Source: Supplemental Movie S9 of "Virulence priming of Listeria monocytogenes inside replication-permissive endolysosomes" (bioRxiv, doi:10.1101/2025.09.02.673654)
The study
The authors infect human epithelial cell lines with Listeria monocytogenes, a bacterium that can be found in the cytosol or inside membrane compartments of its host cell, and ask how bacterial membrane-damaging proteins and host membrane traffic affect these locations.

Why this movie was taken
It is the wild-type reference for movies of strains in which the bacterial pore-forming toxin listeriolysin O is replaced by another toxin. Live LoVo cells (human colon adenocarcinoma) stably express mRFP-LC3 (cyan), a marker that can decorate some bacteria-containing compartments. Wild-type bacteria express GFP constitutively (orange; multiplicity of infection 20). Actin is magenta. Gentamicin is in the medium. Single merged panel; spinning disk confocal, maximum projections of z-stacks with 0.7 µm steps. The printed clock gives time after infection, 03h02m to 07h30m, over 39 frames (about 7 min apart on average). Scale bar 10 µm.

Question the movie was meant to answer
Where are the bacteria relative to the LC3 signal, and do their number, arrangement and surroundings change over time?

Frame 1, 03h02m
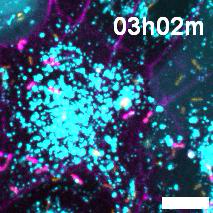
Listeria enters epithelial cells in a vacuole and, in other work, uses listeriolysin O to perforate that membrane and reach the cytosol. There its surface protein ActA recruits Arp2/3, building actin clouds and then comet tails. Some bacteria stay enclosed: in LoVo cells, earlier work found LC3-positive vacuoles in which wild-type Listeria multiplies for hours before they rupture (PMC7580998). LC3 can also mark autophagosomes or damaged vacuoles that restrict bacteria. Gentamicin kills extracellular bacteria, so growth seen here should be intracellular. The movie follows which of these fates wild-type bacteria take.

At three hours the population is already mixed. Many rods in and around the central LoVo cell are densely coated with actin, and one at its lower left edge adjoins a curved actin trail, so these bacteria have probably escaped into the cytosol. Other GFP rods, notably over the neighbouring cells, lack both actin and an LC3 coat; they may be newly cytosolic, in unmarked vacuoles, or outside the cells. The central cell is packed with LC3 vesicles, probably including many autolysosomes, because mRFP survives acidic compartments; this abundance alone does not show a response to infection. A few GFP-bright spots lie within LC3 clusters and are candidates for enclosed bacteria, although projection could superimpose separate layers. An oval ring of LC3 vesicles nearby contains no obvious bacterium.

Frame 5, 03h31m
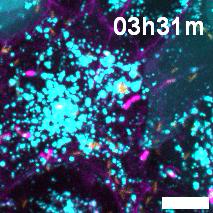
Wild-type Listeria is growing in the cytosol while a smaller set stays with LC3. Beside the LC3 cluster at the central cell's right edge, an actin-coated rod lengthens steadily from about 2.5 to 4 µm and now bends at a slight waist. It is probably elongating and dividing, with its actin coat maintained; two bacteria lying end to end would look similar. Over the neighbouring cell, where rods were bare, a few now carry weak actin, so some have probably reached the cytosol and begun ActA-driven assembly, although identities cannot be tracked at seven-minute intervals.

The GFP-bright spot in that same LC3 cluster stays with it as the cluster shifts, as does another at the lower edge of the vesicle mass. Such persistence favours real enclosure over chance overlap, without showing whether these bacteria are alive. The LC3 vesicles are less tightly packed, and the empty oval ring has dispersed, so it was probably a transient vesicle arrangement.

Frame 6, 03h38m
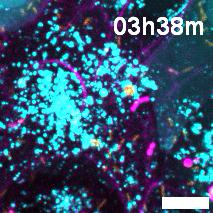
Cytosolic Listeria in the central LoVo cell appears to have moved from being coated with actin to being propelled by it. A curved actin band about 14 µm long now skirts the LC3 vesicle mass where none was visible seven minutes ago, and a short actin-coated rod near its fainter end has gone. That rod probably set off, leaving a comet tail whose older filaments are depolymerizing while ActA and Arp2/3 nucleate new ones at the brighter end. No bacterium is resolved at the tip, so a host actin fold remains possible.

The bacteria that keep their coats look like they are dividing: the rod beside the LC3 cluster shows a clearer waist, and another lower down now has two lobes. Actin assembly and growth thus seem to proceed together, without LC3 on these rods.

The two GFP spots within LC3 clusters remain in place, further supporting enclosure. A third bright spot in the central mass is no longer distinct, so its enclosure is doubtful.

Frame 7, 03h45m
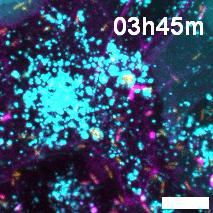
Cytosolic Listeria continues to grow and move, and the actin it builds turns over quickly. The long curved actin band around the LC3 vesicle mass has vanished within one interval. This favours a comet tail, whose filaments disassemble within minutes in other cells, over a stable host fold, although its bacterium still cannot be identified. Beside the right-hand LC3 cluster, the waisted rod is now sharply bent into two actin-coated arms, each nearly 3 µm long. The daughters are probably separating while still hinged at the septum. More rods in the lower neighbouring cell also carry actin, consistent with further escape and ActA activity.

The two enclosed GFP spots now look like rounded bodies about 2.5–3 µm across, with LC3 around mottled GFP and no actin coat. They are probably vacuoles holding several bacteria, and those bacteria are probably growing: the lower body's GFP covers over 1.5 times its area at 03h02m, and the upper one's about 1.3 times. A third LC3 patch, at the tip of one actin-coated arm, now contains some GFP, but projection overlap could explain it.

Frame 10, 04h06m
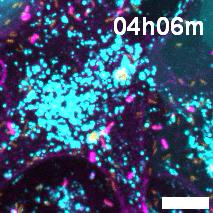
Wild-type Listeria is multiplying in two places: as actin-coated rods in the cytosol, and probably also inside the two LC3-marked compartments. Since 03h02m the GFP area has about doubled in the lower compartment, from 3 to 6 µm², and grown about 1.6-fold in the upper, from 5.6 to 9 µm². This is roughly the pace reported for LC3-positive replication vacuoles in these cells, where the doubling time is near 100 minutes (PMC7580998). The GFP stays compact and mottled, with LC3 around it and no actin coat, so LC3 is marking a place where bacteria grow rather than one where growth is stopped. Closer packing or brighter GFP could add to the increase. Actin-coated rods now touch the lower compartment, but a coated rod was already approaching from outside, so this is no clear evidence of escape.

Outside, short, strongly actin-coated rods are now more common at the upper edge of the central LoVo cell and in the neighbour to its right. Division and new ActA-driven actin assembly on previously bare bacteria probably both contribute. The hinged pair has come apart: one arm shortened and disappeared first, leaving a compact actin-coated bacterium. The GFP-containing third patch has not persisted, which makes enclosure there unlikely. The central LC3 vesicles have spread into looser clusters without obvious recruitment to the coated rods.

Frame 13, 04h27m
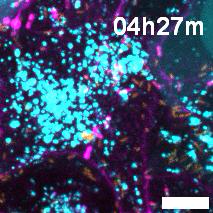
One of the two LC3-marked compartments has probably broken open while the other persists. The upper one held compact, growing GFP from 03h02m for more than an hour; by 04h13m its GFP has spread into a streak with several separate rods just outside, and then the bright focus is lost. Actin now mingles with LC3 at that site, within about fifteen minutes. Listeriolysin O could have ruptured the membrane, letting bacteria that multiplied inside disperse and recruit actin through ActA. Degradation of GFP, or coated bacteria passing over the site, cannot be excluded, although separate rods next to the site favour release. The lower compartment keeps its bright GFP, still covering about 6 µm², twice its area at 03h02m, but is flatter, with less LC3 over it and still no actin coat.

Growth continues outside LC3: a coated rod at the upper left persists while becoming two-lobed, probably dividing. In the right-hand neighbour, bare GFP rods now form groups, while coated rods are fewer, so actin coating does not simply rise with bacterial number. An LC3 patch now abuts the compact coated bacterium from the hinged pair, through chance contact or local recruitment.

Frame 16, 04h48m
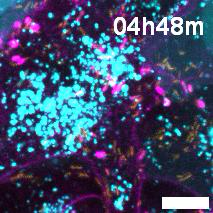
The second LC3-associated compartment has probably opened too, late and over about twenty minutes. The GFP in the lower compartment, still compact at first, breaks into several rod-like spots, briefly regains a smaller bright focus, then dims and spreads among short rods at the edge of the LC3 mass, with traces of actin beside them. Membrane rupture by listeriolysin O would explain this; rotation of a still-closed vacuole or loss of GFP could look similar. At the first site, actin and LC3 remain intermingled.

The free population is also expanding into new territory. Groups of bare GFP rods have formed between the cells and in the right-hand neighbour, and scattered rods now lie over the LC3-diffuse cell above it, which held few. Cell-to-cell spread is plausible, but no crossing was seen. Compact actin-coated bodies are again more numerous near this border, so coating fluctuates. One carries overlapping LC3, while most rods show none.

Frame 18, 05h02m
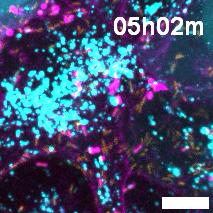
The second LC3 compartment has dispersed further, which fits opening better than rotation of an intact vacuole. At the lower edge of the central LC3 mass, GFP rods were still bunched among LC3 vesicles seven minutes ago. Now only a small GFP remnant remains, with actin-coated rods just outside. Released bacteria have probably moved away or begun ActA-driven assembly, though passing rods could contribute.

Outside LC3, wild-type Listeria forms broader groups of mostly bare rods between the cells and in the right-hand neighbour, probably through both division and movement. At their border, scattered actin-coated bodies have drawn into a tight cluster, while the strongly coated rod below the central mass now looks two-lobed, perhaps dividing.

LC3 touched that rod seven minutes ago but has since separated, so the contact led to no lasting capture. Another rounded LC3 body, about 2 µm across, now abuts an actin-coated body; with no clear GFP inside, it could be a neighbouring autolysosome rather than a bacterial compartment.

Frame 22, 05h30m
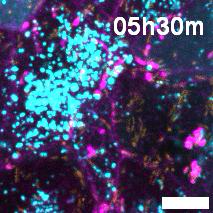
Wild-type Listeria keeps proliferating as LC3-free rods, and no new stable LC3-enclosed compartment is evident. In the right-hand neighbour, loose rows of bare GFP rods gather into several dense groups, with some rods lying nearly parallel. Daughters probably remain beside one another after division, although movement may also contribute. Fewer bright LC3 vesicles lie around them than before; vesicles leaving the field could explain this.

In that cell, a cluster of rounded, actin-rich bodies about 5 µm across appears at 05h23m and is gone by 05h30m, when two clusters of similar size stand farther right. One of these may not be new: an actin-coated rod at 05h16m and a small actin body at 05h23m lay close to its position. Bacterial division is too slow to build these clusters. Bacteria may have assembled actin together, or the host surface may have blebbed; the lack of resolved rods does not decide it, because dense actin hides GFP in single coated rods too. The earlier border cluster should therefore not be assumed to be bacterial.

At the central cell's right edge, near the first opened compartment, actin now forms a chain of segments beside LC3 vesicles. It may be coated bacteria, short tails or cortical actin; actin–LC3 overlap alone does not show recapture.

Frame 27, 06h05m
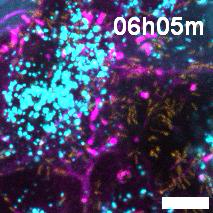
Wild-type Listeria is now multiplying mainly as bare rods in the cytosol of the right-hand neighbour, where GFP rods form more and larger groups. Several lie side by side, as daughters might after division, but the groups also change position, so movement contributes. Few LC3 vesicles lie among them and none encloses a group; LC3 is apparently not restraining this growth.

In the central cell some bacteria are probably moving on actin. At 05h44m two thin curved actin arcs, about 12 and 7 µm long, appear at its left side and are gone or much shortened seven minutes later; another curves along the upper-left cell at 06h05m. Their shape and short life match the earlier comet tail, though no bacterium is resolved at a tip. Finger-like actin structures fan into the upper cell around 05h51m and are fewer by 06h05m, with GFP rods close by. Bacterial protrusions could explain them, but transfer is not resolved.

The two large actin clusters in the right-hand neighbour shrink to a small remnant within seven minutes and are essentially gone by fourteen, which favours host blebs or brief assemblies over growing bacterial groups. A hollow actin body about 3 µm across later appears nearby, of uncertain origin. The epithelium also rearranges: the wedge between the lower cells narrows until its two actin-lined borders meet as one, probably because the central cell's lower extension retracts.

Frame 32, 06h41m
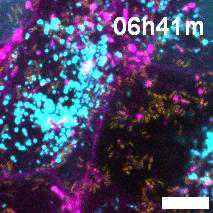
Wild-type Listeria now occupies more of the epithelium, still mainly as bare rods outside LC3. In the right-hand neighbour, GFP rods pack into side-by-side rows and curved bands, but these regroup several micrometres away between successive frames. Division probably supplies the rods, while host cytoplasmic flow or cell movement carries them together; few individual actin tails accompany the shifts. Small groups also appear in the upper-left cell and the cell above, so spread is plausible, though no transfer is resolved.

The central LoVo cell retains abundant LC3 vesicles, yet bare rods become more visible between them from about 06h27. Actin streaks come and go around the mass; by 06h41 a V-shaped one overlaps the lower LC3 cluster and a brighter patch overlaps the upper. Without resolved enclosed GFP, these could be coated bacteria passing through, or superimposed layers, rather than recapture.

The actin chain along this cell's right edge breaks up, leaving a thin border, and the hollow body is gone by 06h12, so both were transient.

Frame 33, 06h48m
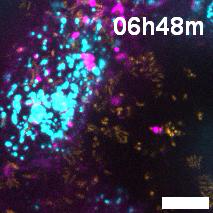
The host cells and the imaged depth have probably shifted relative to each other. The actin borders around the central LoVo cell and the LC3-rich cell at the right edge vanish together, too broadly for local disassembly, so this is poor evidence for loss of junctions or LC3.

Wild-type Listeria remains mostly bare and outside LC3. In the right-hand neighbour, the packed rows are replaced by many small clumps, an arc of rods in the upper part and rosette-like groups near the lower right. Regrouping or a different layer of the same population could explain this; division alone is too slow. One compact GFP cluster lies beside an actin body, without LC3.

In the central cell, LC3 vesicles now form larger rounded masses, about 3 µm across, perhaps by clustering or fusion; no enclosed bacterium is clear. The V-shaped actin is gone, whereas the upper patch persists as a solid body about 3 µm across with little LC3 over it. This favours adjacent or overlapping structures over LC3 recapture.

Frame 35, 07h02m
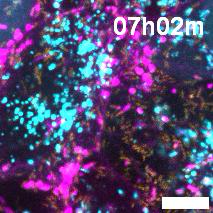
Actin borders around the central LoVo cell and the LC3-rich cell at the right edge return together within seven minutes, so their absence reflected a shift in imaged depth, not junction or LC3 loss. Changes in amount across this interval are therefore unreliable.

What holds in either layer is that wild-type Listeria lies mainly outside LC3. In the right-hand neighbour, mostly bare rods go from scattered clumps and branched files at 06h55 to dense, winding bands. In the central cell, a file of bare rods about 4 µm long occupies an area with few LC3 vesicles, consistent with cytosolic growth there too.

The large LC3 masses now resolve into many small vesicles, favouring clustering or overlap over the fusion I suggested earlier. LC3 still overlaps actin in places, but without clear enclosed GFP.

Rounded actin bodies, 1.5–2 µm across, line the upper border, and a larger mass lies below the central cell, where actin was thinner at 06h41m, the last comparable layer. Dense actin has probably built up along these contacts. Host blebs or folds, or crowds of coated bacteria pushing against the border, could each produce it; few rods are resolved inside, but dense coats hid the GFP of single bacteria earlier too.

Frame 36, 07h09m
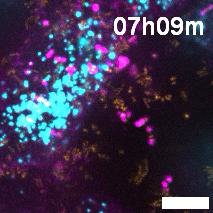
The imaged depth has probably shifted again: the actin borders and the LC3-rich cell at the right edge disappear together, as at 06h48. Apparent losses of actin, LC3 or bacteria are therefore not good evidence of a response.

In this layer too, wild-type Listeria stays largely outside LC3. In the right-hand neighbour, mostly bare rods form separate clumps, including a compact patch of side-by-side rods about 5 µm long, consistent with daughters staying together in the cytosol. Rounded actin bodies lie in a loose chain beside some clumps, without LC3; they may be coated bacteria or host blebs.

The central cell's LC3 vesicles again look packed into broad masses, as at 06h48. My 07h02 argument against fusion compared different layers, so clustering and fusion both remain possible. An actin streak about 3 µm long and a smaller actin spot overlap these masses, but without distinct GFP inside, they do not establish LC3 recapture.

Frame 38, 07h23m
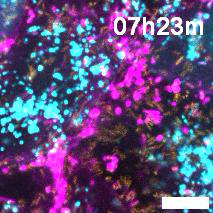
Wild-type Listeria still fills the right-hand neighbour mainly as bare cytosolic rods. At 07h16, in a layer much like that of 07h09, GFP clumps remain without LC3 while the chain of actin bodies beside them has gone. Those bodies were therefore short-lived host blebs or brief actin assemblies, or they moved away; they were not stable coats on the clumps. The rods also regroup, with a hooked band now near the lower right, faster than division could arrange them.

By 07h23 the imaged depth has probably shifted back, because actin borders and the LC3-rich right-edge cell return together. Their return is not itself assembly, but the borders are much heavier than when last in view: the lump below the central cell at 07h02 is now a continuous thick band, and merged rounded bodies fill the upper border. Actin has probably kept accumulating at these contacts, from blebs, folds or coated bacteria; a small depth difference could exaggerate it. In this layer, closely aligned rods form an oval group about 7 µm long without an actin or LC3 coat, probably daughters kept together.

The actin streak over the central LC3 mass lasts to 07h16, still without distinct GFP inside. At that cell's lower right margin, an LC3 patch touches some GFP at 07h23, but one frame cannot separate recapture from overlap.

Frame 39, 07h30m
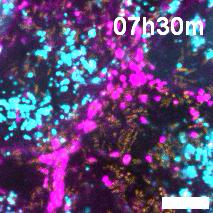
Wild-type Listeria ends the movie as a large, mostly bare cytosolic population outside LC3. The actin borders stay visible this time, so these two frames compare more safely than most recent pairs. In the right-hand neighbour, the flat oval group of aligned rods is gone, and a similar group about 5 µm long now stands nearly upright beside its former place. It was probably turned by cytoplasmic flow or cell movement; division alone could not reorient it within seven minutes.

The LC3 patch touching GFP at the central cell's lower right margin has not persisted in place, which weakens the case for recapture there. Near the LC3-rich cell at the right edge, faint LC3 now overlaps a rod group, but overlap could explain this.

The thick actin bands at the borders persist with little change in extent, so they are more durable than the earlier clusters, while single rounded bodies rearrange: a large one beside the rods is lost and others line the border. Host blebs or folds, or dense coats on bacteria at the contacts, remain possible. Thus LC3 enclosure was clearest early, in two compartments where GFP grew before they probably opened, while later growth was largely LC3-free.

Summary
Listeria enters epithelial cells in a vacuole; in other work, listeriolysin O perforates it, and cytosolic ActA then drives actin assembly through Arp2/3. At 03h02m both states seem present: actin-coated rods, probably cytosolic, and two bright GFP bodies within LC3 clusters of the central LoVo cell. Until 04h06m these bodies stayed compact and without actin but grew, the lower from about 3 to 6 µm² and the upper from about 5.6 to 9 µm², so their bacteria were probably multiplying inside. Coated rods outside also elongated and appeared to divide; transient curved actin bands at 03h38m and 05h44m were probably comet tails. The upper body spread into a streak and separate rods at 04h13m and lost its focus by 04h27m; the lower one broke up between 04h34m and 05h02m. Rods and actin lay nearby, so both probably opened and released bacteria. From 05h30m, mostly bare rods formed growing groups in the right-hand neighbour, probably by division plus movement within the cell. By 07h30m such groups were widespread, and thick actin lined the cell borders. Changes in imaged depth after 06h41m make late amounts less reliable.

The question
Most wild-type bacteria lie outside LC3, and this becomes clearer as they multiply. The exceptions are the two GFP bodies, LC3-associated for over an hour, whose GFP area rose about 1.6-fold and twofold by 04h06m. This fits the LC3-positive vacuoles in which wild-type Listeria replicates with a doubling time near 100 minutes in LoVo cells (PMC7580998), so LC3 here marks a temporary growth site rather than a block. Neither stays compact by 05h02m, and no new stable one appears. Arrangement changes from scattered rods, many actin-coated (03h02m, 04h06m), to loose groups (05h30m) and dense, mostly bare groups (06h48m, 07h30m). The area of bare GFP rods rises about sixfold from 03h02m to 06h41m, including any rods that lost their coats. Location outside LC3, the overall increase and GFP growth in the two bodies are fairly clear. Rupture and exact numbers are less so, because projections superimpose layers, individual rods cannot be followed and the depth shifts. Listeriolysin O's role needs the comparison strains.

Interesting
1. Many early rods carry dense actin, whereas the later groups are mostly bare (04h06m versus 06h48m and 07h30m). Crowding, limited host actin or lower surface ActA could explain this. The contrast is fairly certain, its cause is not. Staining ActA and Arp2/3 at fixed times, at several infection doses, would test it.

2. Bacterial groups are densest in a neighbour that has few LC3 vesicles from about 05h30m, while the LC3-packed central cell shows fewer. That same area held more LC3 vesicles before 04h13m, so low LC3 may follow cell movement or infection rather than precede growth. LC3-related defence, unequal entry or bacteria hidden by bright LC3 are all possible; confidence is low. Counting bacteria per cell in three dimensions, with and without ATG16L1, would help.

3. Dense actin accumulates at cell borders: among frames with borders in view, its area nearly triples from 06h41m to 07h23m and then holds at 07h30m. It could be blebs, folds, or bacterial protrusions between cells, since dense actin hides GFP inside. The increase is fairly clear, its identity is not. Faster imaging with a membrane marker, an uninfected control and an ActA mutant would distinguish these.

